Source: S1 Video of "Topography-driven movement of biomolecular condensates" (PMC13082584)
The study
The authors use a cell-free assay, with no cells present, to ask how the shape of a lipid membrane and attachment to it affect biomolecular condensates. Two purified multivalent proteins, PRM4 and SH34-6xHis (40 µM each), form liquid condensates above microgrooved PDMS (grooves about 7 µm deep, 10 µm wide) coated with a DOPC lipid bilayer.

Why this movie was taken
It compares membranes without and with 2 mol% DGS-NTA, a lipid that binds the histidine tag on SH34. Yellow is the condensate (5% of PRM4 labelled with AF488); magenta is the membrane (Fast-DiI). Confocal time-lapse, shown as side views across a groove; condensates with little lateral movement were chosen for this view. A title card names the 0% condition, which comes first; the 2% condition presumably follows. A clock is printed on the images, probably min:s; the paper counts time from protein addition. Frame interval not stated. Scale bar 5 µm.

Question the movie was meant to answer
How do the shape and position of a condensate in a groove change over time, and does this differ with the membrane-binding lipid?

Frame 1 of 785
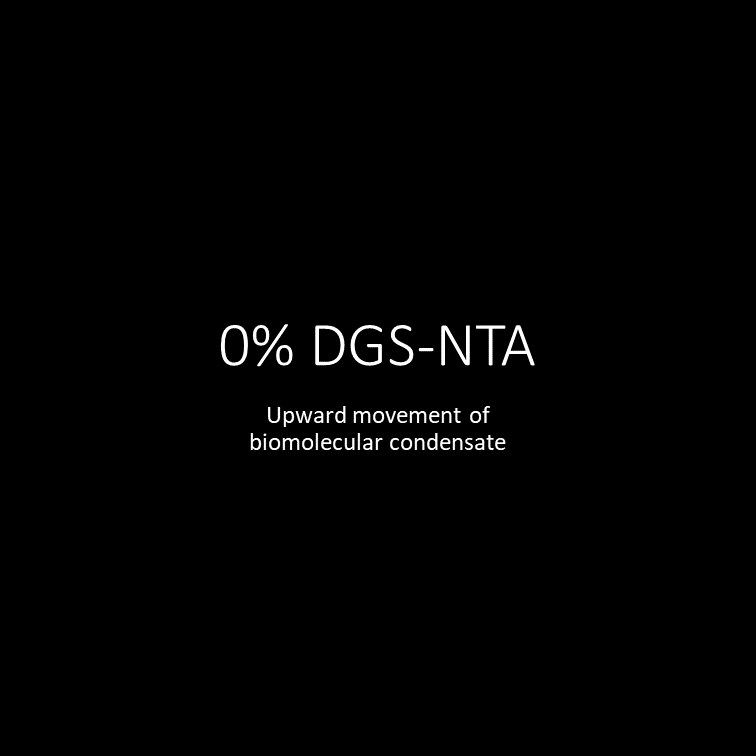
The system is a two-protein liquid resting on a lipid surface, with no cells. PRM4 carries four repeats of a proline-rich motif and SH34 carries four SH3 domains that bind it. Each bond is weak and short-lived, but with four sites per protein they build a shifting network that separates from solution as dense droplets, which in similar systems fuse and round up under surface tension. AF488 on a small share of PRM4 reports the condensate, and Fast-DiI reports the DOPC bilayer lining the grooves.

The experiment probes how strongly the droplet wets that bilayer. DGS-NTA, normally charged with nickel, would grip the histidine tag on SH34 and reward contact with the membrane. At 0% this tether is missing, so only weaker, nonspecific attraction should remain. A poorly wetting droplet squeezed between groove walls pays for its distorted surface, and as it grows it could probably lower that cost by moving toward the open top, against its tendency to sink.

No condensate or membrane is visible yet: this is the title card for the untethered condition. It announces upward movement, which the coming frames must show; the droplet's starting shape and depth are still unknown.

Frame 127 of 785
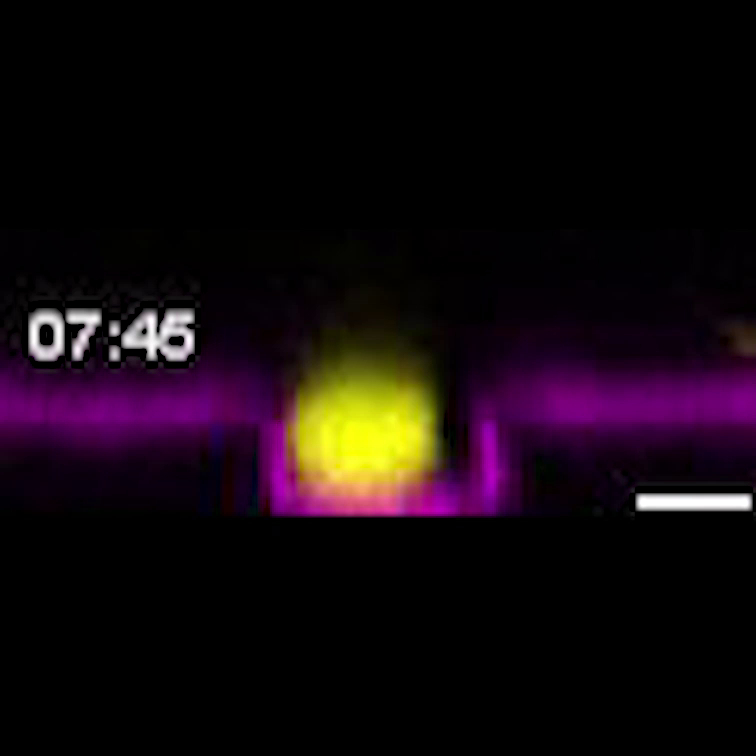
Seven minutes 45 seconds into the clock, probably counted from protein addition, PRM4 and SH34 have already condensed into a dense droplet that has settled inside the groove. The AF488 signal forms one compact body roughly 6 µm across, on the membrane-lined floor and close to one side wall. Droplets this large probably grew by fusing with smaller ones as they sank, though that happened before this view.

Without the tether, the condensate does not spread along the bilayer. It leaves a clear gap at the far wall and does not run into that bottom corner, as expected if the proteins bind each other more strongly than they bind DOPC. The signals overlap at the floor, but axial blur makes it hard to tell true contact from close approach or to measure a contact angle.

The droplet is narrower than the groove, so it is not yet squeezed from both sides as I suggested earlier. Gravity can hold it low, and no rise is visible yet.

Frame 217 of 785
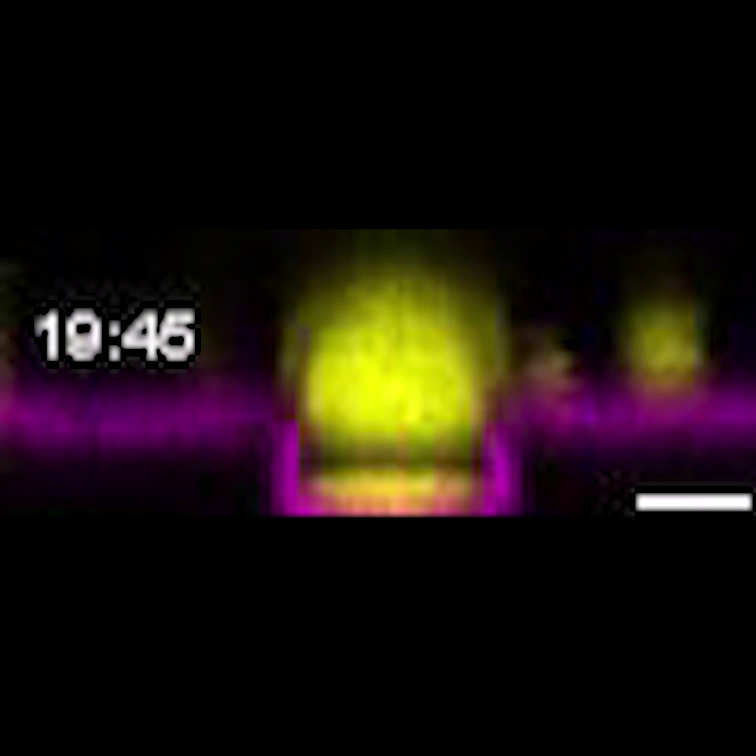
Without the tether, the condensate first filled out in the groove and has now jumped off the floor. For more than eleven minutes it stayed seated while widening from about 6 to 8 µm, advancing until it spanned the groove by 19:05. Fusion probably fed this growth: at 15:45 a streak of PRM4 signal trails onto its top, and at 17:45 it widens by half a micrometre, first in its upper part. Inflow along the groove, outside this view, could contribute too.

The shift itself came within the last 40 seconds. The bulk now bulges above the rim, with a dark band beneath. Poorly attracted to the bilayer, a droplet pressed between two walls can round up by moving toward the open top. At this size surface tension probably outweighs gravity, so slow growth could end in a sudden jump. A merger could have triggered it.

The PRM4 signal still at the floor matches the base of the seated droplet at 19:05 in width and brightness. It is therefore probably the same droplet, recorded in the lowest slices just before it left, rather than condensate left behind.

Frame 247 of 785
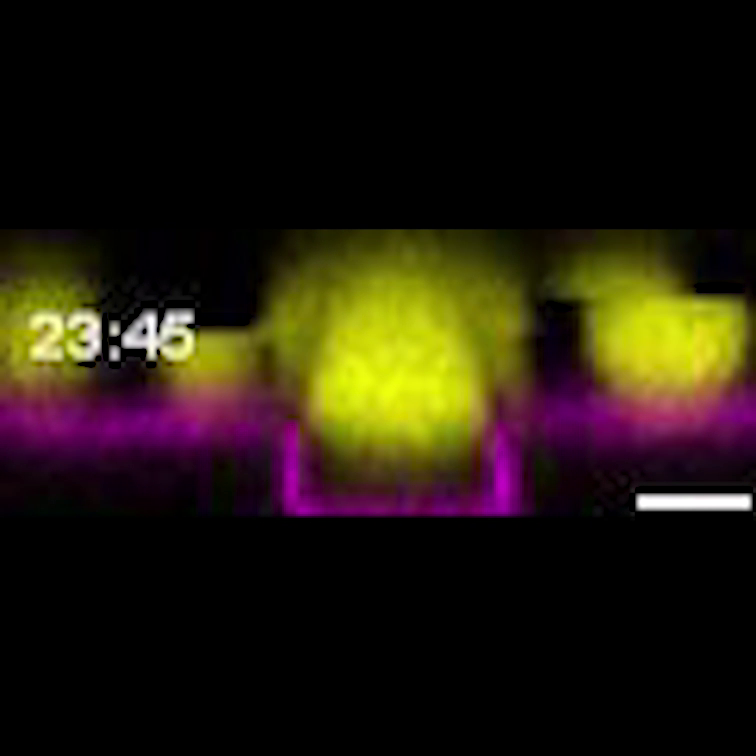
Without the tether, the condensate has fully left the groove floor and now sits perched at the opening. By 20:25 the PRM4 signal on the floor is gone, while the bilayer there still looks continuous. A move this quick fits release from confinement better than gradual growth.

For the next three minutes the droplet holds its height, its underside roughly 2 µm above the floor. Gravity does not pull it back, probably because re-entering would mean squeezing its surface between the walls again.

Condensates on the flat ridges are also growing. The farther neighbour enlarges slowly, then by 23:45 is abruptly wider and brighter, suggesting fusion or arrival of more condensate. The nearer one ends abruptly partway up, and a thin PRM4 bridge at that height reaches the central droplet, which in the slices above has already widened from about 9 to 11 µm. The simplest reading is that fusion with the nearer neighbour began partway through this scan, though sideways sliding of that droplet remains possible.

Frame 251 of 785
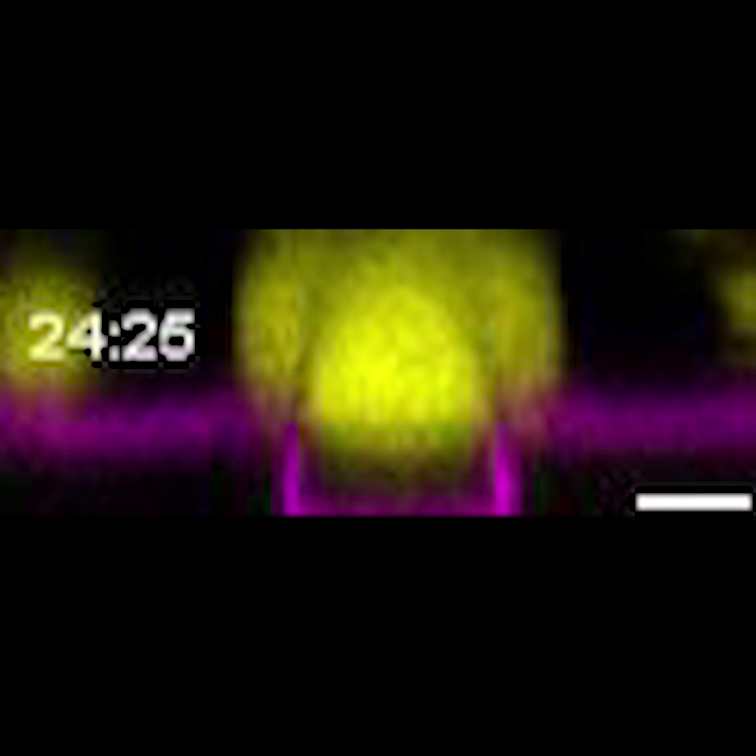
Without the tether, the perched condensate has abruptly grown, most likely by fusing with neighbours. Within 40 seconds its PRM4-rich body widens from about 11 to nearly 14 µm and now overhangs both ridges, while the two flanking condensates disappear. The nearer one was probably absorbed. The larger one may have merged too, but it could also have drifted off, since condensate signal has appeared at the edge of the view on that side. The join itself falls between time points, and droplets outside this plane may have contributed.

The merged outline is already smooth, so any rounding was quick, as expected of a liquid pulled together by surface tension. Added volume does not push the condensate back down: its underside stays at about the same height and the floor stays clear. Being wider than the groove, it would have to deform more to re-enter.

The dimmer shoulders line up with the ridges, so they probably reflect imaging through the relief rather than a separate, less dense phase.

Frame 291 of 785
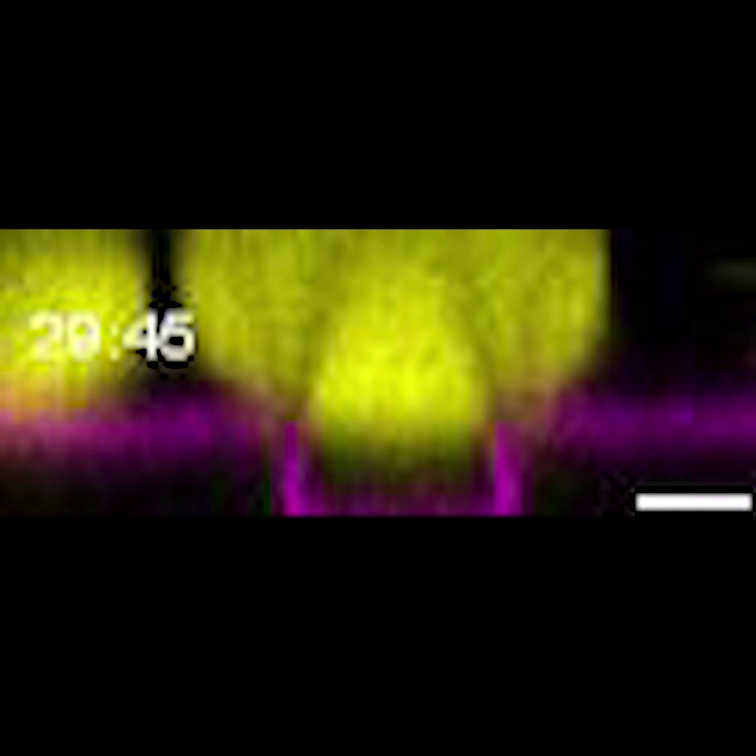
Without the tether, the perched condensate grows in another step rather than steadily. For about four minutes it stays close to 14 µm wide while separate droplets drift past above the ridge without visibly joining it. After a slight widening, its PRM4-rich body jumps from about 15 to 18.5 µm in the 40 seconds between 29:05 and 29:45. If roughly spherical, that would nearly double its volume, so fusion with another large droplet outside this plane is the likeliest cause. A shift along the groove, bringing a wider section into view, could contribute.

The larger condensate now curves inward beneath its sides, toward the groove rims, instead of spreading over the ridge bilayer. This supports poor wetting, although blur prevents measuring the contact angle. Its underside stays at nearly the same height and the floor remains clear.

The condensate on the neighbouring ridge also enlarges and brightens. The jump brings the two much closer, but a gap of about 1.5 µm still separates them at their nearest point, so they have not fused in this plane.

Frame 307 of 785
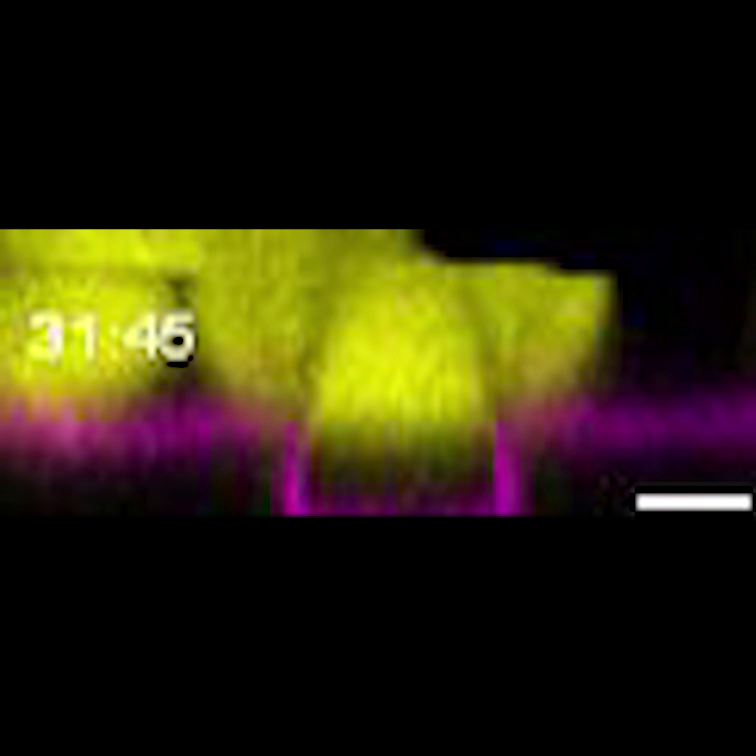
Without the tether, the perched condensate now appears to fuse with its neighbour from the adjacent ridge, caught partway through a z-scan. Until 31:05 the neighbour's edge creeps closer, narrowing the gap to roughly 1 µm while the central droplet barely changes. By 31:45 PRM4 signal bridges the gap in the upper slices. There the central droplet's far edge steps back by about 8 µm toward the neighbour, while the lower slices keep the old outline.

The simplest reading is a scan running upward: the lower slices recorded two droplets, then they touched and surface tension began pulling the joined liquid together. The flat, stepped top would then be a sequence in time, not the droplet's real shape. A sudden sideways slide is possible, but would not as easily explain the bridge.

The merger probably pulls condensate off the far ridge, as expected where little holds it to DOPC. Whether it also leaves the groove opening is not yet shown; the lower slices may predate the join.

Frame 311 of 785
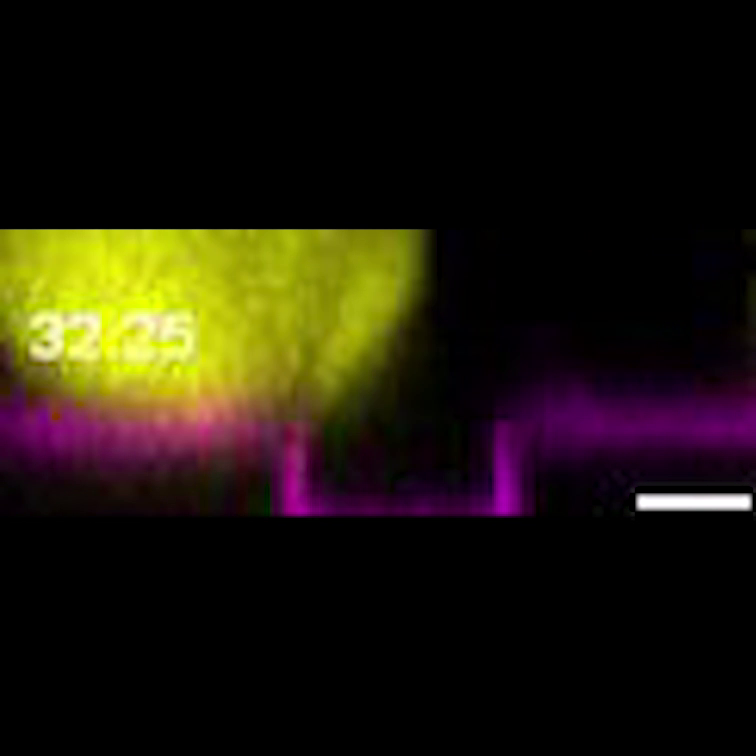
Without the tether, the condensate has now left the groove opening, drawn onto the neighbouring ridge by fusion. At 32:25 the gap between the two droplets is gone and one continuous PRM4-rich body remains. Its far edge has pulled back about 8 µm and matches the edge already seen in the upper slices at 31:45. That supports an upward scan that caught the merger midway, and means most of the retraction took well under a minute.

Surface tension probably drove this, pulling two liquids toward one compact shape centred between them. The far ridge and groove interior show no clear condensate left behind, and the bilayer there still looks continuous, so adhesion to DOPC was too weak to hold the droplet in place.

The merged condensate curves up and away from the near rim, overhanging about half the opening without sagging in. At this size, its position seems set more by fusion partners than by the groove.

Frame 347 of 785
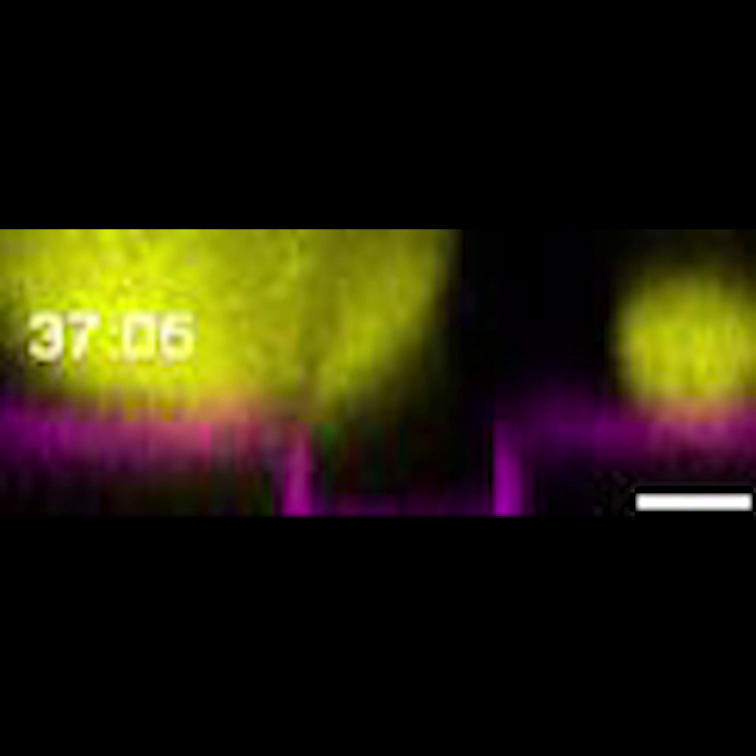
Without the tether, the merged condensate holds its place on the ridge, overhanging the groove without sagging in. From 32:25 to 35:05 its outline barely changes, so rounding after the fusion was essentially complete by 32:25. By 36:25 its overhanging edge has stepped forward by a little over half a micrometre and stays there, perhaps through a small merger out of view or a slight shift.

Meanwhile the far ridge, cleared by the earlier retraction, is reoccupied. A small droplet at 34:25 appears displaced between slices, as if sliding mid-scan, and is gone by 35:05, so the bilayer did not hold it. At 35:45 streaked PRM4 signal enters from the edge of the view, and by 36:25 a condensate at least 6 µm across sits there, too abruptly to have grown in place. It probably moved in from just outside the view, where an edge of PRM4 signal disappears at the same time. The part in view remains rounded rather than flattening over the DOPC, consistent with poor wetting. The groove stays free of condensate; the fainter floor bilayer more likely reflects focus drift than lipid loss.

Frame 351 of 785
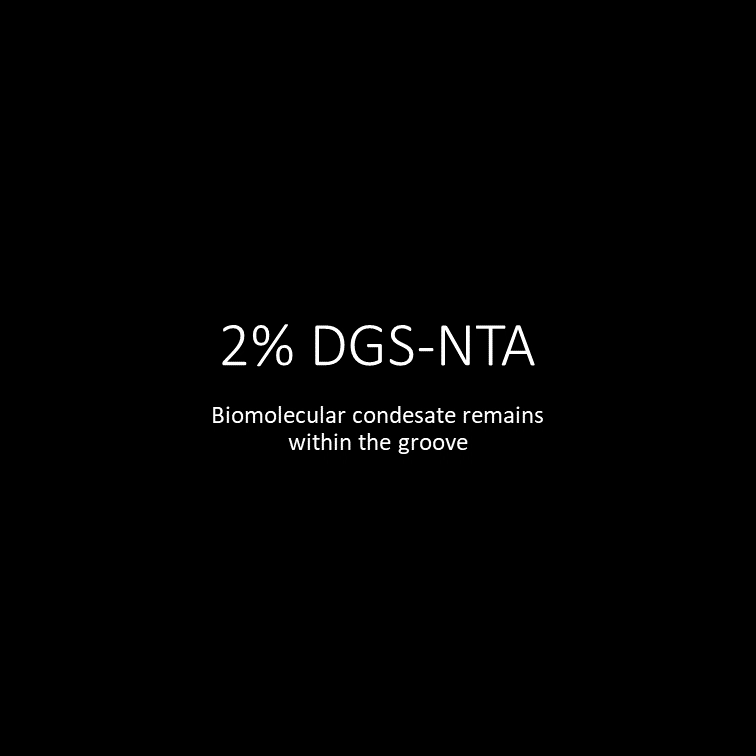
The experiment now switches to a membrane that can hold the condensate. The untethered droplet stayed out of the groove, overhanging from the ridge, up to its last time point at 37:05. This title card opens the 2% DGS-NTA condition and announces that the condensate stays in the groove, which the coming frames must show.

With nickel bound, DGS-NTA lipids can grip the histidine tag on SH34, so each contact with the bilayer lowers the system's energy. Because DOPC bilayers are fluid, tethered lipids could also diffuse and gather beneath the condensate, strengthening the hold, as a theory of mobile tethers predicts (PMC13256346). A groove offers floor and two walls to bind, so confinement that seemed costly without the tether could become favourable.

If wetting is the cause, the condensate should fill the bottom corners, follow the walls and stay down as it grows or fuses. Staying low while still rounded could instead mean it is simply too small to be squeezed.

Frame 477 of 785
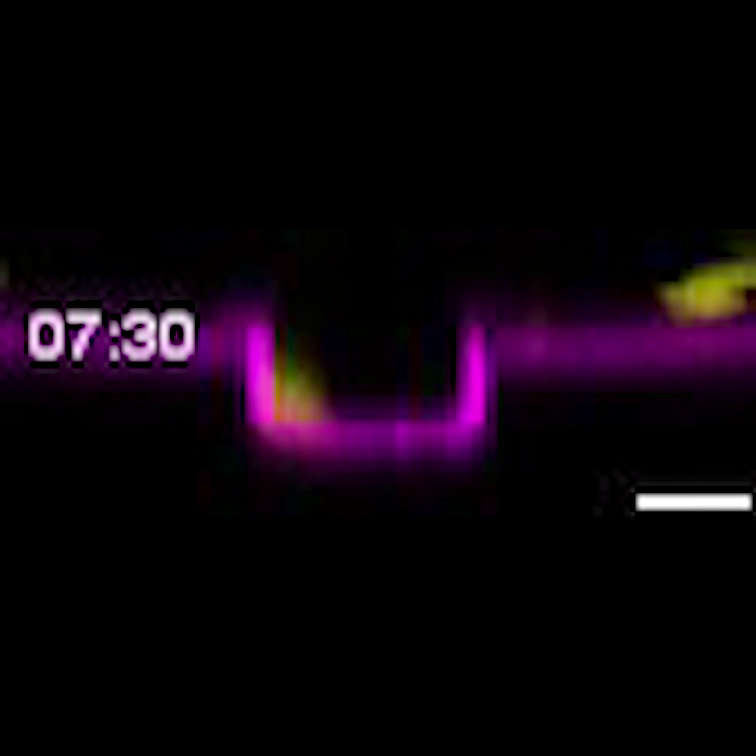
With the tether available, the condensate sits as a small wedge in a bottom corner of the groove, pressed against wall and floor at once. At 07:30 the PRM4 signal is about 2.5 µm wide at the floor and tapers as it climbs more than half the wall. Its exposed side slopes across the corner instead of bulging outward, and its signal overlaps the bilayer.

That shape fits wetting: SH34's histidine tags probably bind DGS-NTA on both surfaces, and a corner gives the most membrane contact for the least exposed liquid. At nearly the same clock time, the untethered condensate was a compact body that left a gap at the far wall. The comparison is imperfect because this condensate is much smaller, and blur hides the true contact angle.

The opposite corner and most of the floor show no clear condensate, so the groove is only beginning to fill. Another condensate lies just above the neighbouring ridge, a possible later source of material. Staying down during growth remains untested.

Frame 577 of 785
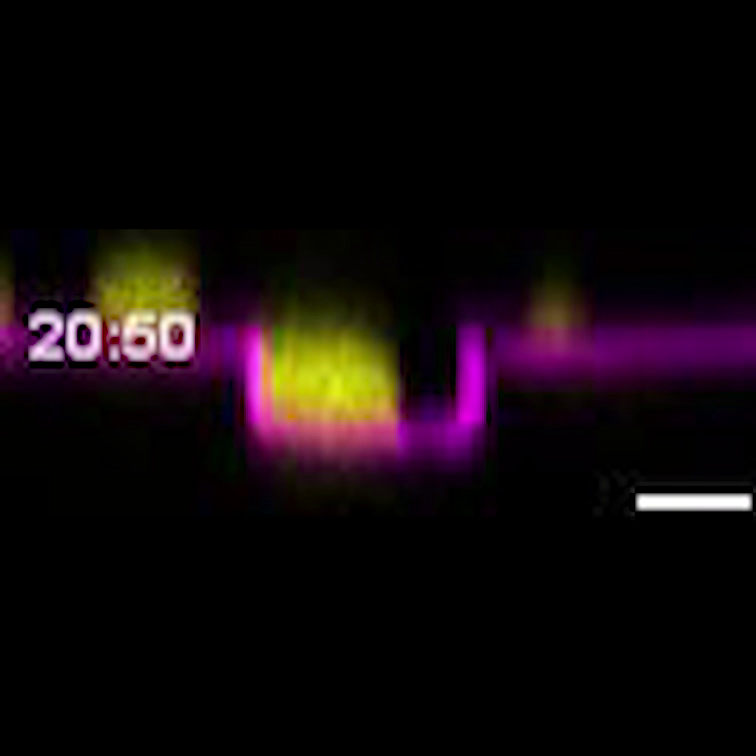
With the tether, the condensate grows along the groove floor while keeping its hold on the corner. Its PRM4-rich body widens from about 2.5 µm at 07:30 to 4.6 µm at 14:10, partly in steps: between 11:30 and 12:10 its cross-section enlarges by about half. It then slows, reaching about 5.5 µm at 20:50, while its top rises close to the rim. It stays against both wall and floor throughout, as expected if SH34's histidine tags hold it to DGS-NTA.

Small droplets enter the groove beside it at 08:50, 17:30 and 19:30, and each is gone at the next time point. They may have fused with it, but little growth follows directly. The larger steps, with no droplet seen joining, point to condensate arriving along the groove.

The early wedge has become a block with a rounded top and a steep front, and the far corner remains bare. This looks like partial wetting rather than spreading as a film.

A larger ridge condensate still present at 14:50 is gone by 16:10, so the tether probably permits sliding over fluid lipids. At this clock time the untethered droplet had already left the floor, but only after spanning the groove. This one still leaves a gap of nearly 3 µm, so two-walled confinement remains untested.

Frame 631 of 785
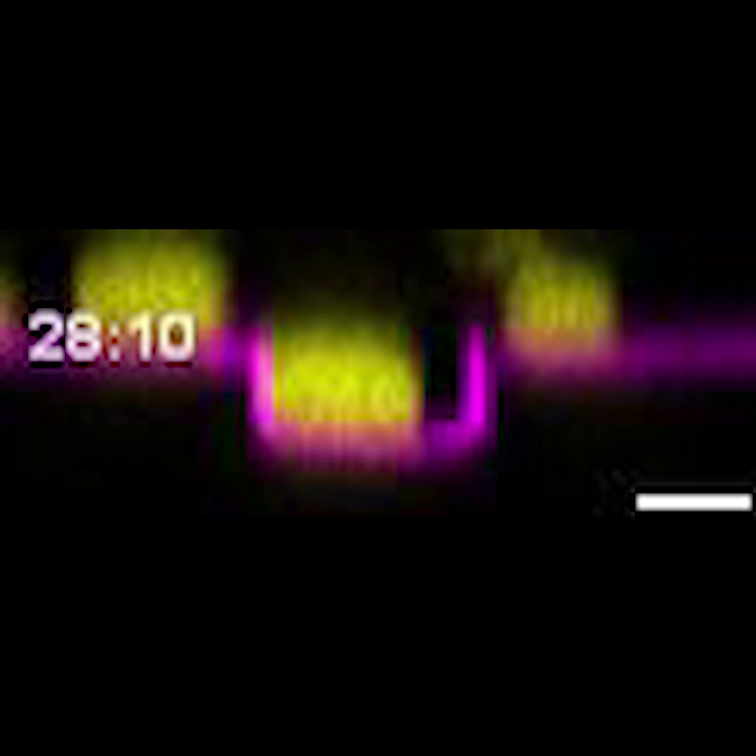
With the tether, the condensate keeps spreading across the groove floor without losing its corner. After a step of about 0.4 µm by 22:10, its front advances slowly, widening the PRM4-rich body from about 5.5 to 6.4 µm overall and narrowing the bare gap from nearly 3 to about 2 µm. Its top stays near the rim, so the added material goes mainly sideways, as expected if SH34's tags on DGS-NTA make contact with floor and wall favourable. No merger is resolved; small fusions or inflow along the groove could supply it.

Ridge condensates grow more abruptly. One widens between 22:50 and 24:10. The small one on the opposite ridge brightens and widens by 24:50, then widens again at 27:30, probably by fusions out of view. Both otherwise enlarge in place, compatible with tethering. At 28:10 more PRM4 signal appears above the far rim, perhaps an arriving droplet.

The untethered droplet had jumped out by this time, but only after reaching about 8 µm and both walls. This one is still smaller and touches one wall, so the critical comparison remains open.

